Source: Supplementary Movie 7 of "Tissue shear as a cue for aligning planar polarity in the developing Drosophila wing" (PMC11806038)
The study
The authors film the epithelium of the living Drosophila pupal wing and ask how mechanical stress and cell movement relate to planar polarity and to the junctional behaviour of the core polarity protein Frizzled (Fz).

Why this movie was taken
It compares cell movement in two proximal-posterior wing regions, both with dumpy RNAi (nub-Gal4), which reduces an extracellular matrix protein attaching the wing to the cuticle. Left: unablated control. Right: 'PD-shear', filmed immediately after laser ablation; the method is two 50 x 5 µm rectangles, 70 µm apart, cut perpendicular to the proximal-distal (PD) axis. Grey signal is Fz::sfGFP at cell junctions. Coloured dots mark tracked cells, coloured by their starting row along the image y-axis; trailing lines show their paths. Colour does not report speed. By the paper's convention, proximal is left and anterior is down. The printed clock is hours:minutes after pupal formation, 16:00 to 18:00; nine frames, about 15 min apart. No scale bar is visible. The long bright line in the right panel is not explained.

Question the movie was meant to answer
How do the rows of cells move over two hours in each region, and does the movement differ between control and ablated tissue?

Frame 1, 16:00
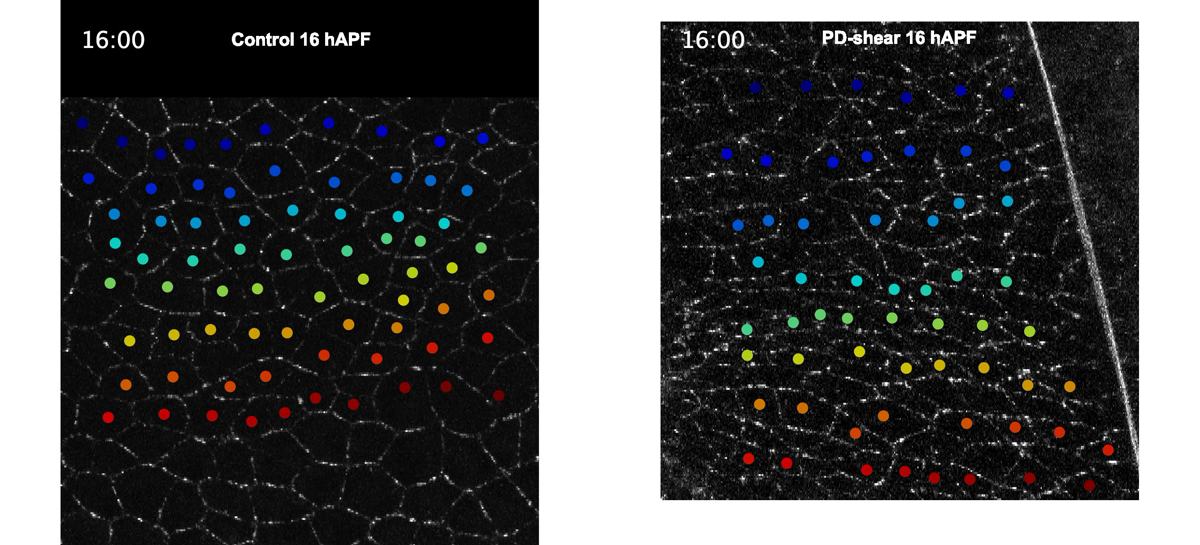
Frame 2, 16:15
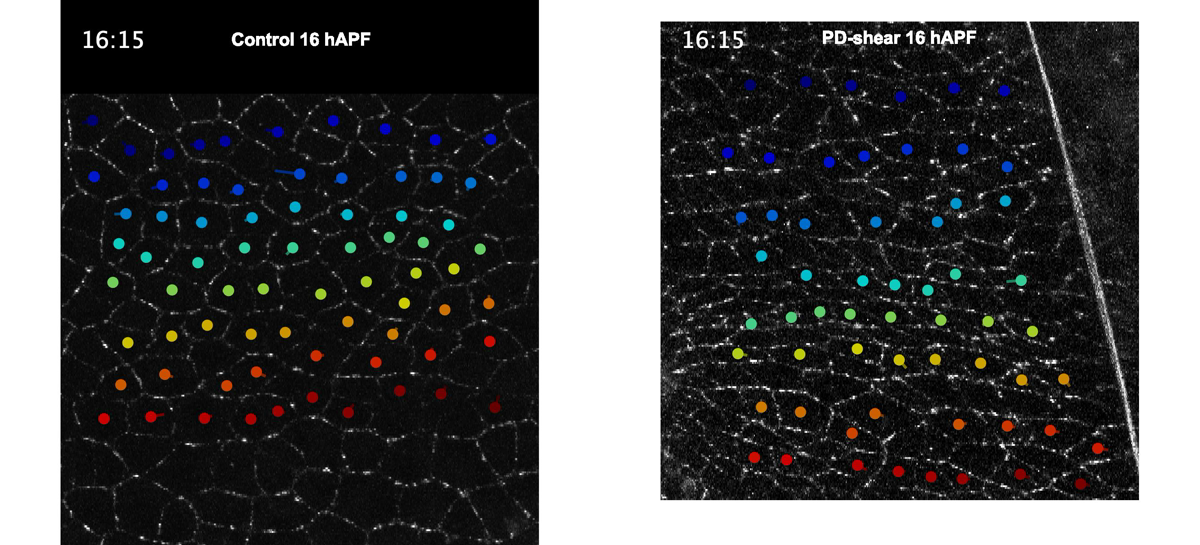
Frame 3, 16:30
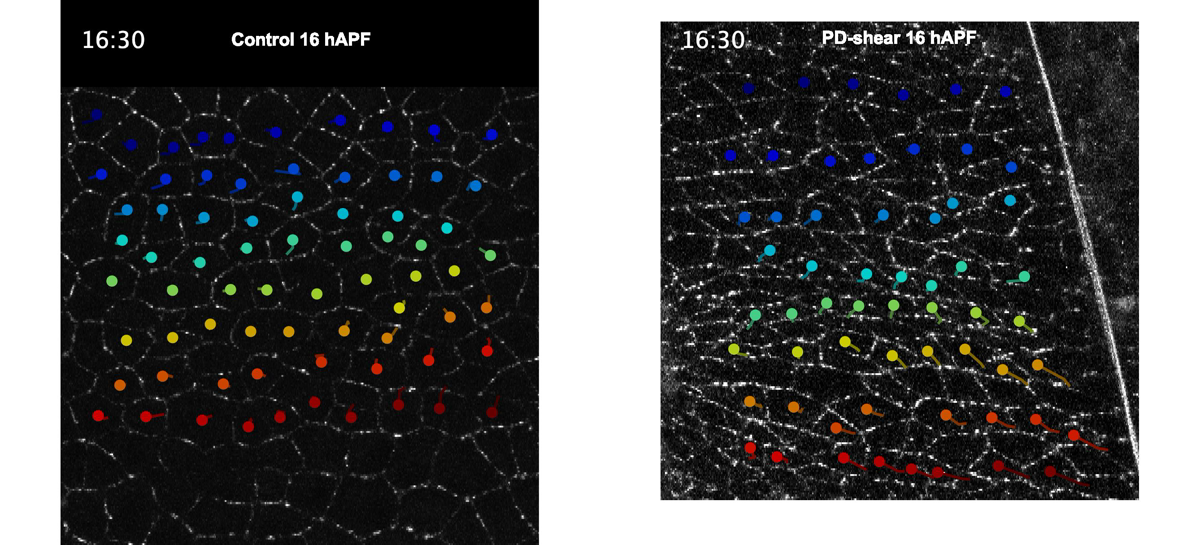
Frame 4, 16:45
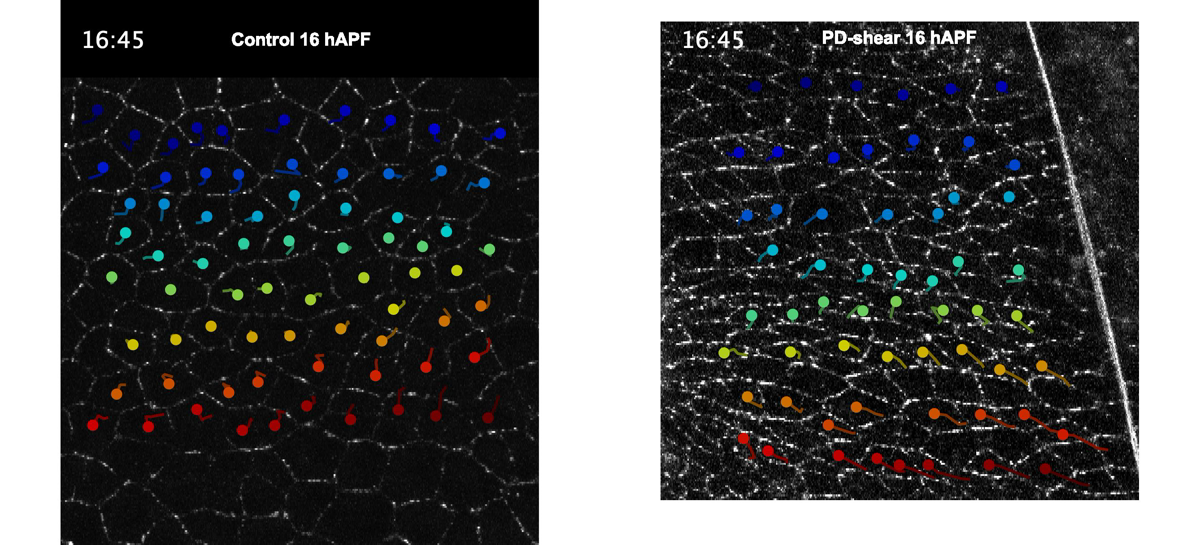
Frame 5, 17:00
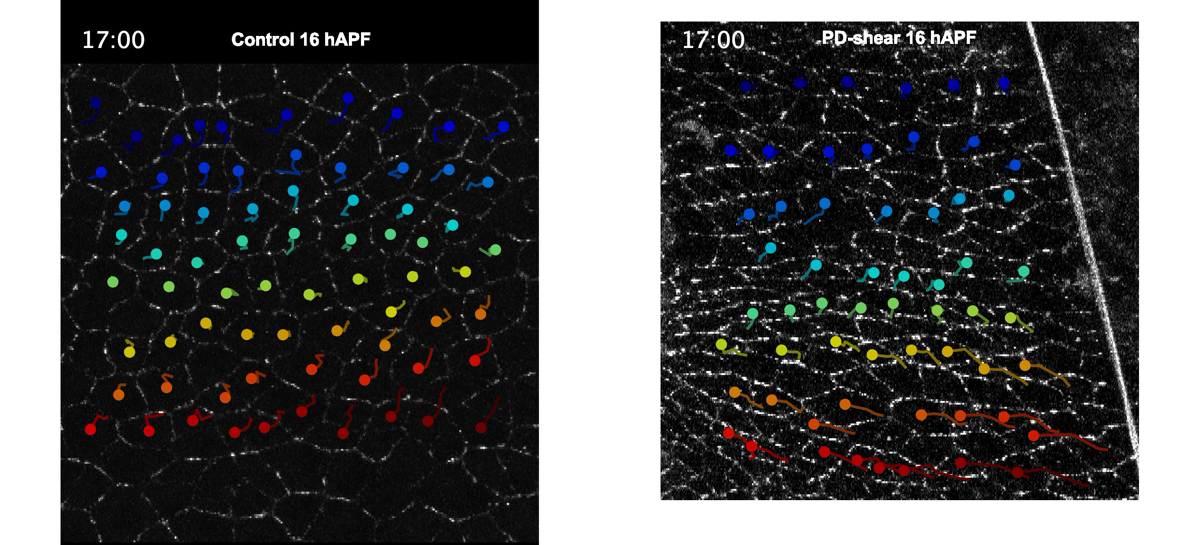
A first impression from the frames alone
The two tissues may change area in opposite directions. The control rows spread apart along AP by about a fifth without obvious PD shortening, so the tracked control patch probably gains area. In the PD-shear tissue, the anterior rows shorten along PD by about a third with little compensating AP spread, so that patch apparently loses area. Pure shear in a constant-area sheet predicts neither result. The ablated tissue may therefore differ in apical area regulation (constriction, extrusion, or loss of AP spreading) as well as in sliding. Tissue tilt and the 17:30 track jump are alternatives for the apparent loss.

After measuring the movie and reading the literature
Cut wing patch shrinks while uncut patch expands
In the one movie filmed at this early stage, a tracked patch of uncut fly pupal wing came to cover about 18% more of the image in two hours, while the anterior half of a patch between two laser cuts lost about a tenth before a sudden tracking step and about a fifth by the end; the cause is untested.

No cause could be tested here: cell areas could not be segmented reliably, and the 3D stacks needed to correct for tilt are not available. What follows is about projected tissue area in one movie, one patch per condition.

In the uncut patch, 72 of 72 tracked cells spread along the anterior-posterior axis by 20% and shortened along the proximal-distal axis by 3%, an area gain of 18%. In the cut patch (59 of 59 cells linked) the anterior half shortened by 23% with 4% spread and lost 21% of its area; the posterior half lost 8%, by narrowing along the other axis. The reader's "about a third" is nearer a quarter.

The junction texture, matched with dots masked out, gives +18% for the control, -15% for the cut patch and about -24% for its anterior half. The secure part of the anterior loss is the 11% by 17:15, where dots and texture agree. The rest includes the jump at 17:30: in the two lowest right rows texture cannot confirm the dot steps, across the whole panel it shows no loss in that step, and the two methods time the later loss differently.

The control gain is along one axis, so magnification cannot explain it. The loss fits tissue released from tension and pulled towards contracting wounds. Etournay and colleagues found that severed wings acutely lose wing and cell area, and that dumpy wings shrink; the authors describe continued wound contraction. But the posterior half does not shorten proximal-distally, and the loss at 16:30 is not mainly anterior. Tilt of about 40 degrees remains possible: a line appearing only at 17:15 suggests a change of depth or projection, and stack depths do not exclude it.

The first reader's constriction or extrusion is untested. Segment counts fall and mean segment area rises at 4 of 4 settings, against constriction at face value, but over-segmentation of long cells could produce this.

It does not repeat: 0 of 2 ablated movies at 28 h lose area (0.97 and 1.10), and 0 of 3 unablated dpy-RNAi panels gain (0.90-0.94). No other movie covers 16 h, so stage, region and wing cannot be separated from ablation.

Fig. 6, which shows this experiment, plots velocity gradients, not area; I found no area measurement in the text, supplementary legends or review file. The practical point is a caution: in this 16 h example "PD-shear" is not area-preserving in projection. It is a new case of a known response.

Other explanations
1. Tilt or dimpling of the cut tissue (about 30%; untested). A 0.77 shortening needs about 40 degrees, a rise of roughly 18-32 um with 0.08-0.14 um pixels; published stacks span about 10-40 um, so it is possible. FOR: a second line crosses the panel only at 17:15, just before the jump, which suggests a depth or projection change. AGAINST: junctions stay visible and half of the anterior loss precedes the jump. It does not explain the control gain.
2. Mistracking at 17:30 as the main cause (about 10%). FOR: unverified steps in the two lowest right rows. AGAINST: 0.89 before it by both methods, and texture without dots ends at 0.85 whole, 0.76 anterior.
3. Active constriction or extrusion, as the first reader suggested (untested; may overlap the best explanation). Anterior segment counts fall at 4 of 4 settings (91 to 65, 103 to 64, 91 to 65, 65 to 50) while mean segment area rises at 4 of 4. At face value this is against constriction, but long cells over-segment more at first, so it is evidence for neither.
4. Control gain from division or cell growth (open). Control segment counts rise and mean segment area falls between 17:30 and 18:00 at 4 of 4 settings, too weak to call.
5. Magnification artefact in the control (below 5%): the gain is along AP only, PD 0.97.
6. Wing-to-wing, region or stage difference rather than ablation: cannot be excluded with one patch per condition.

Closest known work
NEAREST: PMC4574473 (Etournay 2015, opened). SAME: severing the wing before hinge contraction, or a dumpy mutation, reduces pupal wing area; wing and cell area fall acutely within about 45 min, later with more extrusion. DIFFERS: whole blades, laser-severed wild type or dumpy mutant, not a small patch between two slits in dpy-RNAi. LEFT AS NEW: only the strain of these two patches at 16-18 h, including a local AP expansion of an uncut dpy-RNAi patch although the dumpy blade as a whole loses area.
PMC11806038 (source, opened): same movie; velocity gradients only; cites smaller apical area in dumpy wings and reports it in severed wings.
PMC4811803 (opened): formalism to split tissue strain into cell processes; not this experiment.
PMC6035286 (opened): wing expansion by flattening at 4-7 hAPF, too early for this gain.
PMC11449448, PMC11419669 (not opened, abstracts): cell shape changes and divisions around pupal wing wounds; area not checked.

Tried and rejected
Default watershed merged most cells (10-18 of 72 dots separated). Retuned watershed separated 63-72 of 72 control dots and 55-59 of 59 PD-shear dots but over-split cells, so absolute counts and areas were rejected. A coarse patch match was noisy and was replaced by masked, forward-backward-checked matching. Texture anisotropy in the anterior PD-shear half stayed about 0.5-0.6, which does not show the cells rounding up. An enlarged view kept the spacing order of the bottom-row dots from frame 6 to 9, by eye only. A check failed (code error).

